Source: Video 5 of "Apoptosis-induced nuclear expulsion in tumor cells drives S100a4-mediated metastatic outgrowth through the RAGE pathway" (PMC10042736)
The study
The authors treat cultured cancer cells with cell death-inducing reagents, film them, and ask what happens to their chromatin. They compare cells with and without Padi4, a calcium-dependent enzyme that citrullinates histone H3 and is known for its role in the release of chromatin by neutrophils.

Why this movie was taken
It is the Padi4-knockout condition, for comparison with Padi4 wild-type cells. The cells are 4T1 mouse mammary tumor cells lacking Padi4, in serum-free (starved) conditions. The video title and the main text give the drug as Raptinal; the legend body says A23187 calcium ionophore, probably carried over from the previous video, so the drug is not fully certain. Green is H2B-GFP, which marks chromatin; the grey background appears to be transmitted light. One panel. The printed clock appears to be hours:minutes, from 00:00 to 24:20, about 10 min between frames. Scale bar 20 µm.

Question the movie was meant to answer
How do the cells and their H2B-GFP-marked chromatin change over time under the drug when Padi4 is absent?

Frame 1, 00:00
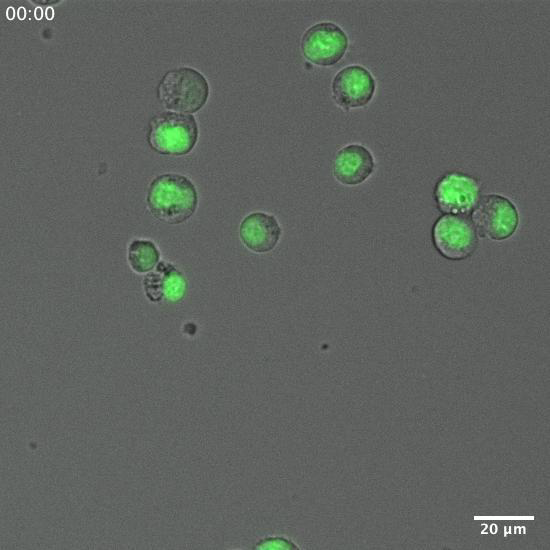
These are 4T1 mouse mammary tumor cells whose DNA is wrapped on histones that include H2B-GFP, so the reporter shows where chromatin is and how tightly it is packed. Normally the nuclear envelope and lamina confine chromatin, and the positively charged histone tails help keep it compact. Padi4, when calcium rises, converts histone arginines to neutral citrulline, which weakens that grip; in neutrophils this helps chromatin swell and escape. These cells lack Padi4, so the movie asks what dying cells do with their chromatin without that step. If the drug is Raptinal, it is known to trigger mitochondrial cytochrome c release and rapid caspase-3 activation, which drives blebbing, DNA cutting and condensation; an ionophore would instead flood the cells with calcium.

At the start most cells look intact. They are round, about 13–16 µm across and unspread, probably because they are freshly plated or loosely attached in serum-free medium. H2B-GFP fills broad, mottled nuclei surrounded by a rim of cytoplasm, with no chromatin visible outside cells. One cell carries little reporter, probably from low expression. In the lower left group, one cell has small, bright, compact chromatin beside dark, granular lobes, so it is probably already dying. The population is therefore not perfectly synchronous.

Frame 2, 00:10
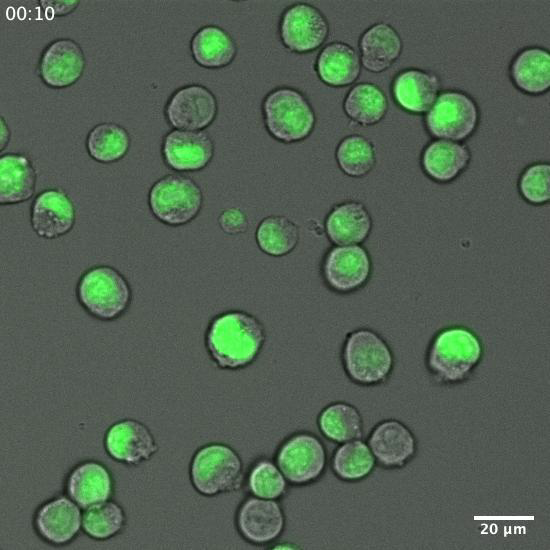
The cells are still settling out of suspension, so the main event is the arrival of new cells rather than death. The field goes from about a dozen cells to more than thirty in ten minutes, far too fast for division, and rounded cells of this size typically sink several micrometres per second. Some cells, such as the left column, stay with only a small shift. The trio on the right and the already dying cell have left their places, so these cells are barely anchored, probably because of the serum-free medium and little time to attach; fluid flow from drug addition could also have moved them.

Chromatin shows no clear response yet. In the cells that can be followed, H2B-GFP still fills broad nuclei, with none visible outside cells. Several newcomers have off-centre nuclei and granular, ragged cytoplasm on the other side, perhaps early blebbing, but their earlier state was not seen. The focus also shifted, so brightness differences do not show compaction.

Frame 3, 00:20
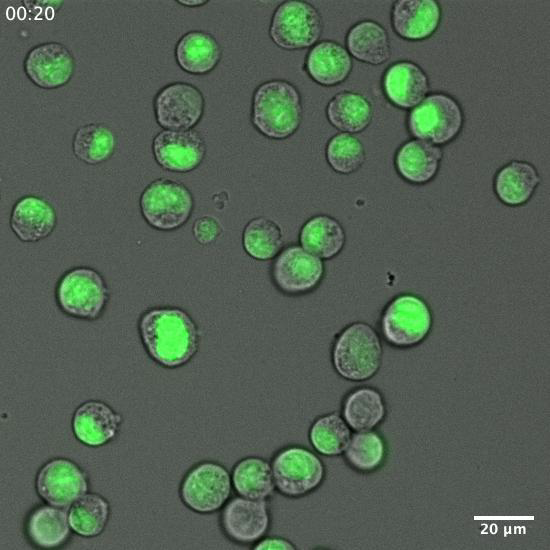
Settling has largely ended: the number of cells is nearly unchanged, and most keep their neighbours while drifting together by a few micrometres. A few loose cells travel much farther, so attachment is still weak. Several also seem to have rolled, turning their off-centre nuclei to a new angle. Some of the ragged cytoplasm noted earlier now looks smoother, so it is weak evidence for blebbing; one lower-left cell does keep a ragged, granular side beside its nucleus.

The cell with the most intense H2B-GFP holds one kidney-shaped mass, about 11 by 15 µm, ringed by granular cytoplasm. The same indented mass lay at another angle ten minutes ago, so the cell has probably just turned. The mass is much thicker than a metaphase plate, which fits one large, perhaps polyploid, strongly labelled nucleus better than condensed chromosomes; its signal is clipped at the top of the display, so its packing cannot be judged. Elsewhere chromatin stays broad, mottled and inside cells, so no general drug response is visible yet.

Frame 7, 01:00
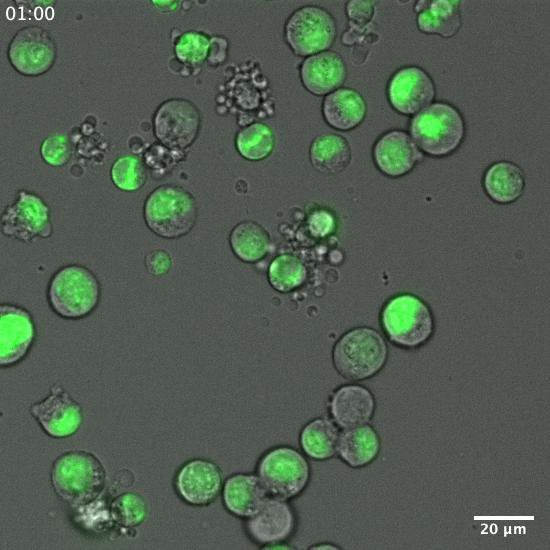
Cell death has begun, with cells entering one by one. About a third of them go from rounded to violently blebbing, and the fastest break up within about ten minutes. In the upper-centre cell H2B-GFP lies across the whole convulsing mass at 00:30 and is gathered into a smooth body at its edge by 00:40. Cytoplasm ends as clusters of small vesicles beside such round bodies, 10–13 µm across, that hold most of the H2B-GFP. This looks like apoptosis: caspase-3 probably activates ROCK1, so actomyosin squeezes the cortex and cytoplasm bulges out where membrane detaches. The speed fits Raptinal, which makes U-937 cells bleb within an hour (PMC11335860), but does not identify the drug.

In the separated bodies, chromatin now forms bright crescents, bands and patches, consistent with early apoptotic condensation. It remains confined, and the vesicles carry little visible H2B-GFP, so without Padi4 these cells come apart without obvious chromatin release so far.

The lower-left ragged cell has kept blebbing, so its earlier texture was probably real early blebbing. The most brightly labelled cell drifts to the field's edge intact, its kidney-shaped nucleus turning but not condensing visibly.

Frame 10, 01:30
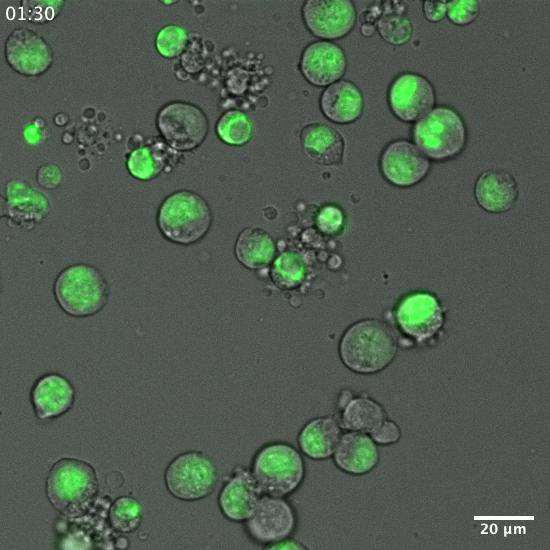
The population keeps entering death one cell at a time while the earliest victims condense their chromatin further. In the low-reporter cell of the lower chain, the cortex goes from smooth to blebbed within about ten minutes and then pushes out large lobes. A neighbour further along the chain and the bright cell to the right also bleb, probably through caspase-driven actomyosin contraction, while many others remain round and intact.

Among the separated bodies, one at upper left holds its size for ten minutes, then collapses from about 10 to 6–7 µm across with intense, nearly uniform H2B-GFP. This suggests abrupt water loss and pyknosis, though expulsion of part of its contents is possible. Other bodies show chromatin arcs around a darker centre, resembling early apoptotic ring condensation. A hazy signal in the lower-left debris is probably an out-of-focus body; no clear chromatin release is visible.

The lower-left ragged cell has become smooth, so its blebs probably retracted; blebbing alone does not mark imminent fragmentation.

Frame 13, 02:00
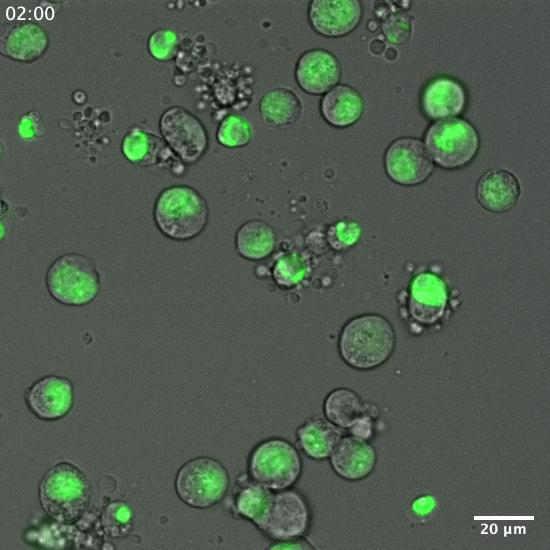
Dying cells are now splitting into a chromatin-rich side and a cytoplasmic side, and their pace differs widely. In the strongly blebbing bright cell to the right, the attached blebs become a ring of separate-looking vesicles, while H2B-GFP fills a smooth dome sharply bounded from granular cytoplasm. Cortical contraction probably pushes the nucleus aside while pinching off mostly chromatin-free cytoplasm. The low-reporter chain cell keeps large lobes for about 20 minutes, then becomes a 12 µm body beside small vesicles, slower than the earliest deaths.

Earlier victims continue condensing: a small lower-left body gathers its H2B-GFP from an irregular patch into a roughly 5 µm ball, and a central one now shows rounded clumps, though it also turned or changed focus. The collapsed upper-left body stays compact, so condensation there is stable so far. A similar remnant drifted in near the scale bar; its death was not seen.

One cell in the right trio keeps an irregular, condensed mass without anaphase, possibly mitotic arrest. No clear chromatin release is visible, consistent with confinement without Padi4, though the comparison is still needed.

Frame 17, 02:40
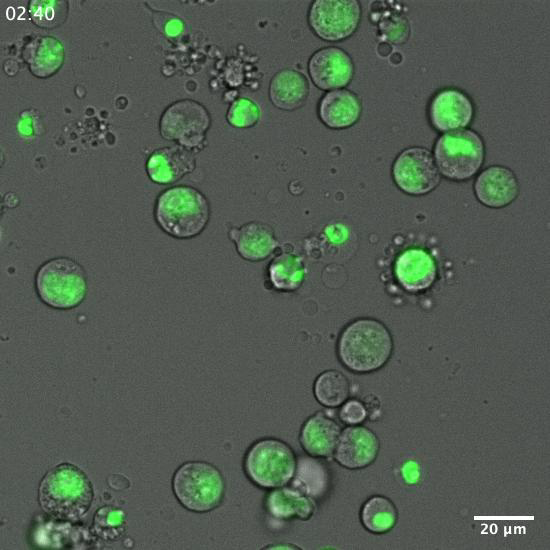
Water balance is now failing in some of the earliest apoptotic bodies. Over about 20 minutes the central body changes from a dense, refractile sphere at 01:50, through a lumpy granular one at 02:00, to compact chromatin inside a faint, roughly 10 µm balloon at 02:10. Its ion control has probably failed, so membrane lifts away as water enters; loss of the membrane barrier is possible, but no dye tests permeability. An upper-left body changes more gradually, stretching over about 30 minutes into a pale, tailed sac as its H2B-GFP rounds into a ball about 6 µm across. Its outline is still continuous, and the vesicle cluster attached to it may be pulling it out of shape. In both, chromatin stays compact instead of spreading into the sac or medium.

New cells still enter death: the round cell beside the central bodies starts blebbing around 02:20, with its chromatin still diffuse. The right-hand bright body remains intact, its vesicles more spread out. In the right trio, condensed chromatin forms a clearer band without anaphase, strengthening the case for mitotic arrest.

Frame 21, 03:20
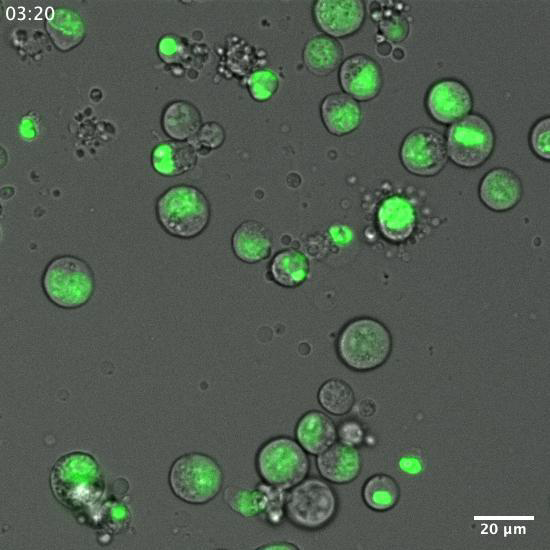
The population divides between cells committed to fragmentation and cells that bleb without breaking up. The large, reporter-poor cell at upper left pinches off a lobe over about 30 minutes, shrinking from about 16 to 13 µm beside a 9 µm body, probably as actomyosin squeezes the neck between them. The blebbing cell near the central bodies instead smooths within ten minutes and keeps diffuse chromatin.

In the lower cluster, a compact body lifts a pale blister between 03:00 and 03:10, and at 03:20 its H2B-GFP looks ragged and dimmer. Water has probably entered beneath the membrane; chromatin may have loosened, though focus may contribute, and no spread into the medium is visible. The central body's balloon fades while its chromatin stays compact, so the envelope has either collapsed or become too thin to see. The tailed upper-left sac rounds up again with a distinct rim by 03:20, which shows that it had stretched without lysing.

The right trio's chromosomes form a sharp metaphase-like plate, still without anaphase.

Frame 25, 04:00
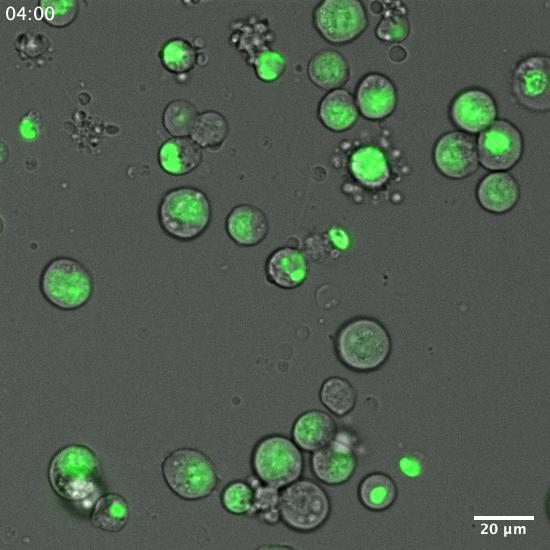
Apoptotic bodies are now reorganising their membranes, which shows that many are not yet fully separated or lysed. In the lower-left pair, the small vesicle-covered body becomes a smooth 12 µm sphere between 03:40 and 03:50, while its H2B-GFP stays a compact ball at one edge. Its vesicles probably merged back through continuous membrane, with water entry helping to swell it. In the lower cluster, the blistered body rounds up again with a distinct rim by 03:30, its H2B-GFP still inside. The right-hand bright body drifts nearly 20 µm with its vesicle ring, so those vesicles are probably tethered.

The upper-left lobe grows from 9 to about 12 µm while its parent shrinks slightly, so the two may still share cytoplasm through a neck.

The central remnant's chromatin stays dense although no clear envelope is visible around it. In the right trio, the chromosome plate turns face-on and appears as a ring about 8 µm across with a dim centre, as metaphase chromosomes do when viewed along the spindle axis. This supports mitosis held before anaphase.

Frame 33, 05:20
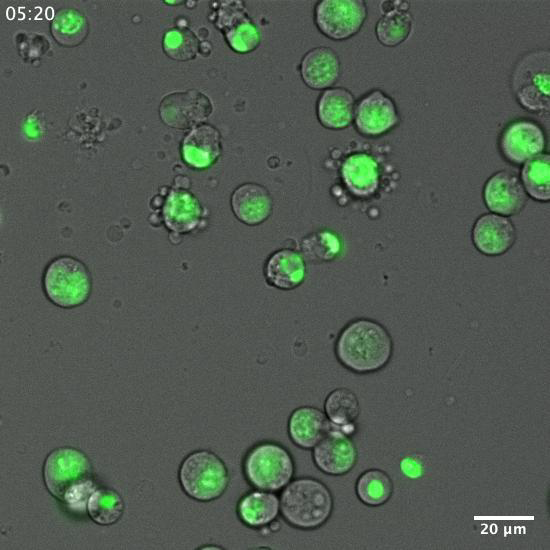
Apoptotic bodies are now pulling their vesicles back in and swelling, while new cells still enter death. The upper-left lobe fuses back with its parent within ten minutes, between 04:00 and 04:10, and the pair rounds into one oval by 04:20; in the lower cluster, a vesicle-covered body becomes a smooth 13 µm oval by 04:40. Both had probably kept membrane continuity, and contraction probably relaxed as ATP ran down. The central remnant's vesicles also become a sac with a distinct outline and chromatin capped at one end, which suggests that membrane had persisted around it.

The large, intact mid-left cell roughens by 04:20 and wears a ring of vesicles by 04:50, shrinking from about 17 to 13 µm; its H2B-GFP concentrates but stays patchy. The cell at the right edge instead inflates into a pale balloon, its granular cytoplasm and clumped chromatin to one side, suggesting osmotic swelling as ion control fails.

Chromatin remains confined even in swollen bodies. The right trio's condensed chromosomes still show no anaphase.

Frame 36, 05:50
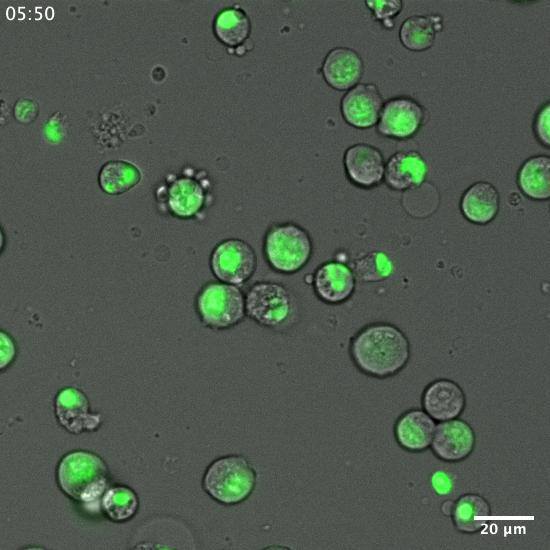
Weak attachment dominates this interval: most bodies drift only slightly until 05:40, then within ten minutes many leave and others arrive. The large bright-ringed body, the upper-left pair, the right-edge balloon and most of the lower cluster are no longer in their places, probably carried off by medium flow, so the newcomers' deaths were not seen and the altered mix is not a burst of new death. The right trio is carried to the field's edge, leaving its mitotic cell out of view.

The cells that stayed advance slowly. The mid-left apoptotic cell keeps its vesicle ring, which suggests tethers, and its H2B-GFP remains inside a rounded body. The central sac's chromatin goes from a ragged cap to a smooth, compact bean, perhaps further condensation, although a focus change contributes.

Two newcomers have pale, nearly empty balloons, one beside a dense chromatin mass and one about 20 µm wide. These probably reflect osmotic swelling of lifted membrane; H2B-GFP has not visibly spread into either, so chromatin still looks confined without Padi4.

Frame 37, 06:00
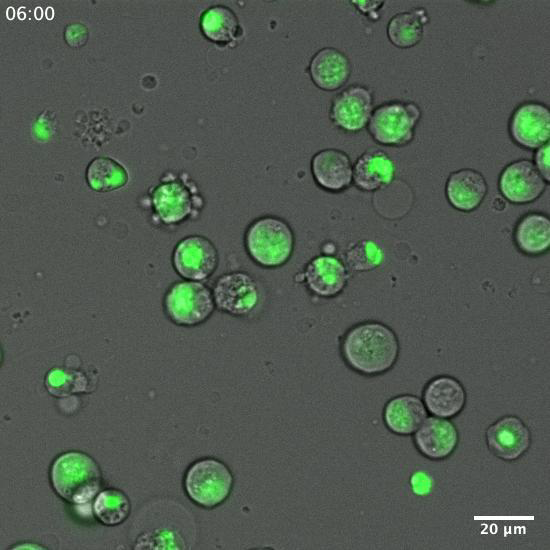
Two neighbours in the upper chain bleb nearly together, the faint bumps they had at 05:50 growing within ten minutes into clear caps and blebs. Their H2B-GFP is still broad and mottled, so cortical contraction comes before any obvious chromatin condensation. Cells here can also bleb and recover, so this alone does not commit either one to death. The cell just above them stays smooth, so contact alone does not set the timing.

Older victims are probably losing osmotic control. The body beside the central sac keeps its size, vesicles and chromatin patches but loses much of its sharp, refractile rim while a nearby intact cell keeps its own, suggesting diluted or leaking cytoplasm. The lower-left body, if it is the same one after shifting, becomes pale with swollen vesicles, and its H2B-GFP goes from a broad cap to a ball about 6 µm across.

The balloon beside the dense mass grows slightly without visible chromatin. More of the roughly 20 µm balloon is now in view, with H2B-GFP clumped in its granular remnant. Membrane swelling still does not visibly disperse chromatin without Padi4.

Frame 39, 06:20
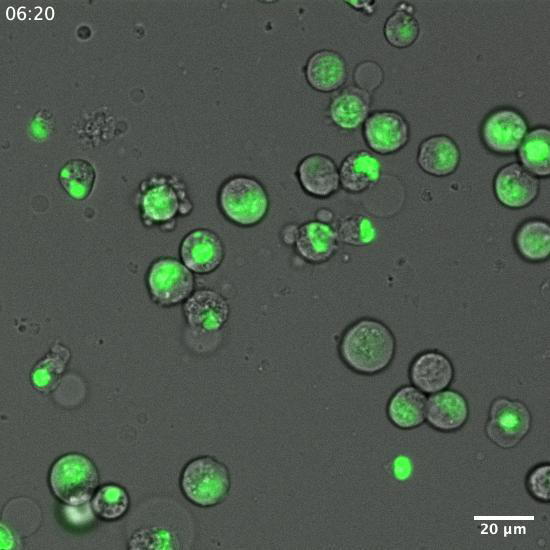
Dying cells are now inflating thin-walled membrane balloons, probably where lifted plasma membrane takes up water as ion pumping fails. One grows below the granular cell of the central trio, going from a faint halo to about 12 µm in twenty minutes. The lower-left body's vesicle swells from about 8 to 11 µm, and vesicles on the body beside the central sac enlarge too. The balloons look nearly empty while granules and H2B-GFP stay behind, so the cytoskeleton probably still holds the contents together, and chromatin shows no visible spread without Padi4.

The two upper-chain neighbours part ways. One expands its cap and gains a pale, 9–10 µm balloon beside it, while the other is smooth by 06:20; both keep broad chromatin. At upper left, a teardrop-shaped body loses its refractile rim as its H2B-GFP separates into a small and a larger ball. This suggests nuclear fragmentation, though turning could have exposed them. The cell at far right pushes out broad lobes around central, compact chromatin.

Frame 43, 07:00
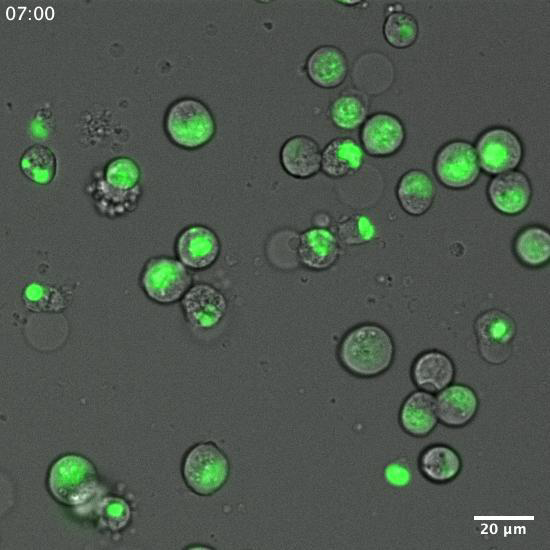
Dying cells keep taking up water into their membrane balloons. The body beside the central sac expands its side vesicle from about 6–7 to 13 µm, mostly by 06:50, while balloons in the upper chain and on the lower-left body grow to about 14 µm. A bilayer stretches only a few percent, so this growth probably draws on membrane from folds, blebs or fused vesicles. The far-right cell also replaces its lobes with one terminal bulge, which suggests merging. H2B-GFP stays in compact masses outside these balloons, so swelling still does not visibly disperse chromatin without Padi4.

The right trio drifts back into view with its cells in the same order. The supposed mitotic cell still holds a compact disc of chromatin, 8–9 µm across, in a round intact cell, so nearly seven hours have passed without anaphase and it is probably arrested.

The mid-left apoptotic cell shifts its vesicles to one side by 07:00, exposing a smooth 12 µm chromatin body. It probably rolled, so the earlier ring may have been a one-sided cluster seen end-on. The teardrop body keeps two chromatin balls as it turns, supporting nuclear fragmentation. The smaller lower-left cell abruptly gains vesicles after 06:50, probably late blebbing around already compact chromatin.

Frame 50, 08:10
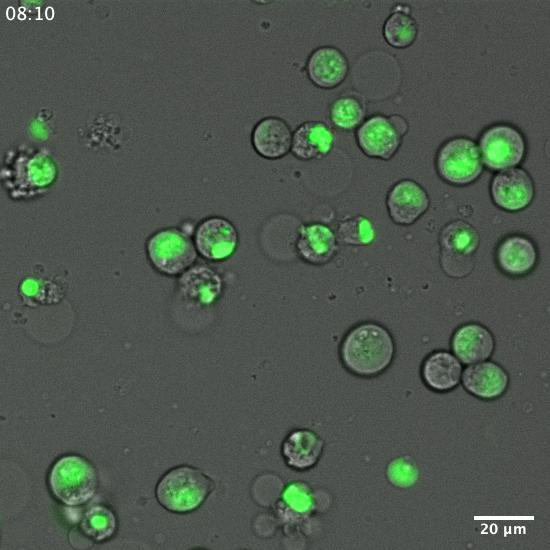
Most dying cells are still slowly swelling, and one remnant is now loosening its chromatin. Near the scale bar, a compact remnant's H2B-GFP spreads steadily from about 9.3 to 10.6 µm across and its mean signal falls by about a sixth, while its summed signal does not fall. The remnant's rim stays sharp in transmitted light, so defocus does not explain it. Hydration of the chromatin, or H2B-GFP spreading into the swollen body, could do this without Padi4. The signal stays round and bounded, so this is not release.

Older balloons grow from about 13–14 to 16 µm without visible chromatin. The smaller lower-left cell swaps its vesicles for one pale balloon, consistent with vesicle fusion. In the central trio, one cell's chromatin becomes a smooth edge cap by 08:00, from condensation or turning. Its neighbour repeatedly bulges and rounds while chromatin stays broad, so its cortex is probably still contracting. An upper-chain cell also bulges out a bleb.

The mid-left apoptotic cell drifts over 25 µm with its vesicles, strengthening the case for tethers.

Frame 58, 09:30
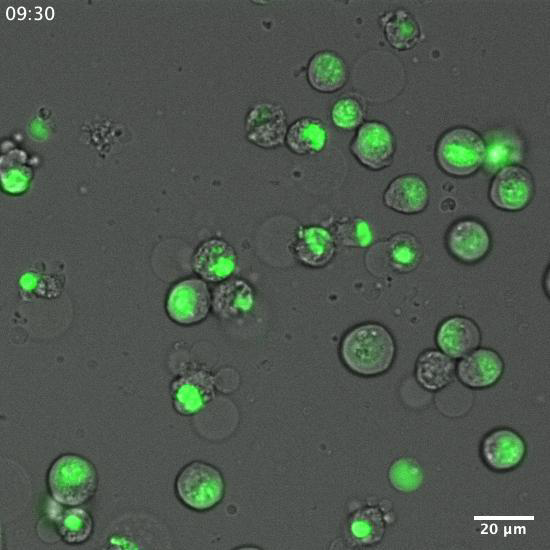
Some cells now go from smooth and refractile to granular within about ten to twenty minutes, followed by ballooning. The reporter-poor upper-chain cell changes by 08:20; the reporter-poor cell of the lower-right trio and the central-trio cell with the chromatin cap follow by 08:40. These last two then carry pale balloons, about 12 and 15 µm wide. The cytoplasm probably lost density as ion control failed, perhaps with membrane leakage; the central-trio cell's H2B-GFP becomes clumped but stays inside its granular body. At far right, the lowest cell of the right trio begins to lift a pale crescent of membrane from about 09:00, its chromatin still broad.

The vesicle-ringed body near the bottom drifts about 50 µm with its balloons, so they are tethered. One reaches roughly 15 µm, by swelling or fusion, while its chromatin stays dense.

The scale-bar remnant expands to about 11.4 µm and dims at nearly constant summed signal, so its H2B-GFP is spreading within a bounded body rather than leaking out. The upper-right haze is the mitotic cell of the right trio leaving focus from 09:00–09:10, with a blurred cell outline around it, and is not release. The topmost cell blebs abruptly by 09:30, so deaths remain staggered.

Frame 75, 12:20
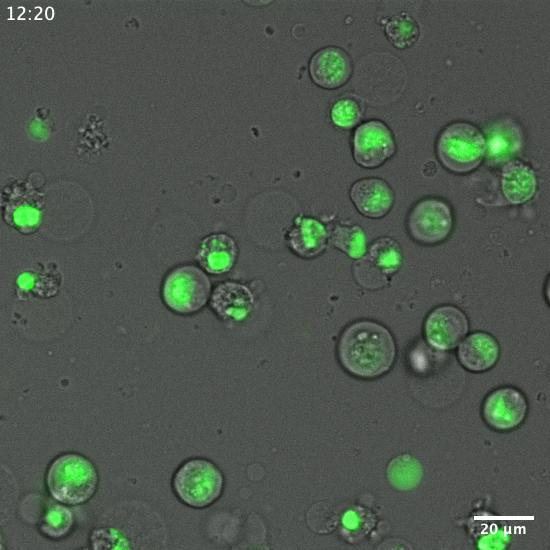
A cell at the far right now loses its blister abruptly. The pale crescent of membrane it had already lifted widens until 11:40, when cell and blister together span about 17 µm. By 11:50 the blister has collapsed into ragged strands beside a round body about 11 µm across, which keeps mottled H2B-GFP and some granules on one side. Lifted plasma membrane has probably torn or deflated; whether the cell interior was opened is not tested. H2B-GFP keeps a sharp edge through 12:20, so chromatin stays confined for at least the first half hour, probably still held by the nuclear envelope and lamina.

Older bodies change slowly. The scale-bar remnant reaches about 12 µm and nearly stops growing, its summed H2B-GFP unchanged, so its chromatin now fills the sac evenly. The central sac's bean-shaped chromatin broadens from about 8.4 to 9.1 µm and dims at constant summed signal, from partial decondensation or turning, but remains bounded. The vesicle-ringed body drifts about 80 µm with its balloon, which supports tethering. Chromatin at the bottom edge lies within a granular body and is not spilled material.

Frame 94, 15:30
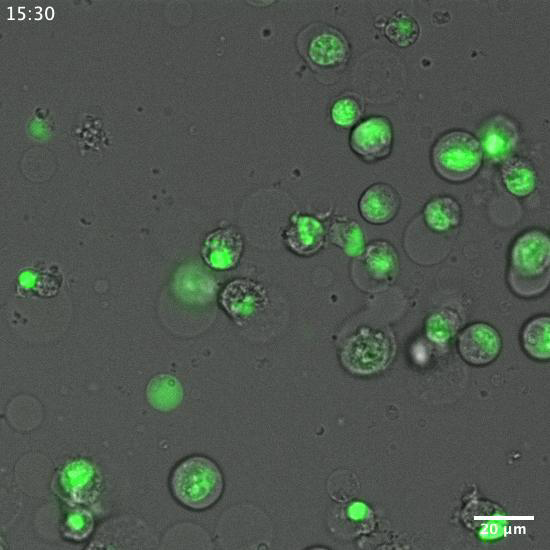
Ballooning now sweeps through cells that had outlasted the early deaths. The round cell right of centre lifts its membrane by 12:50 and grows a pale, roughly 16 µm balloon, leaving a 12 µm granular body. The right-hand pair's upper cell follows by 13:20, the bottom-left cell from about 14:00 and the large reporter-poor cell by 14:30. Probably ion control fails, so water lifts membrane off a denser, shrinking body; H2B-GFP stays with that body.

The central trio's bright cell appears to be pushed out of focus. From 14:30 its H2B-GFP dims into an edgeless haze about 15 µm wide just as a balloon, later 19 µm, grows beside it. A blurred cell body persists beneath the haze in transmitted light while its neighbours stay sharp, so the balloon has probably lifted it; some loosening of its chromatin cannot be excluded.

The scale-bar remnant drifts about 80 µm yet stays round and near 12 µm, so some boundary still holds its H2B-GFP.

The far-right body keeps sharply bounded chromatin among granules, with a small pale balloon nearby, so the collapse of its blister has not led to visible release.

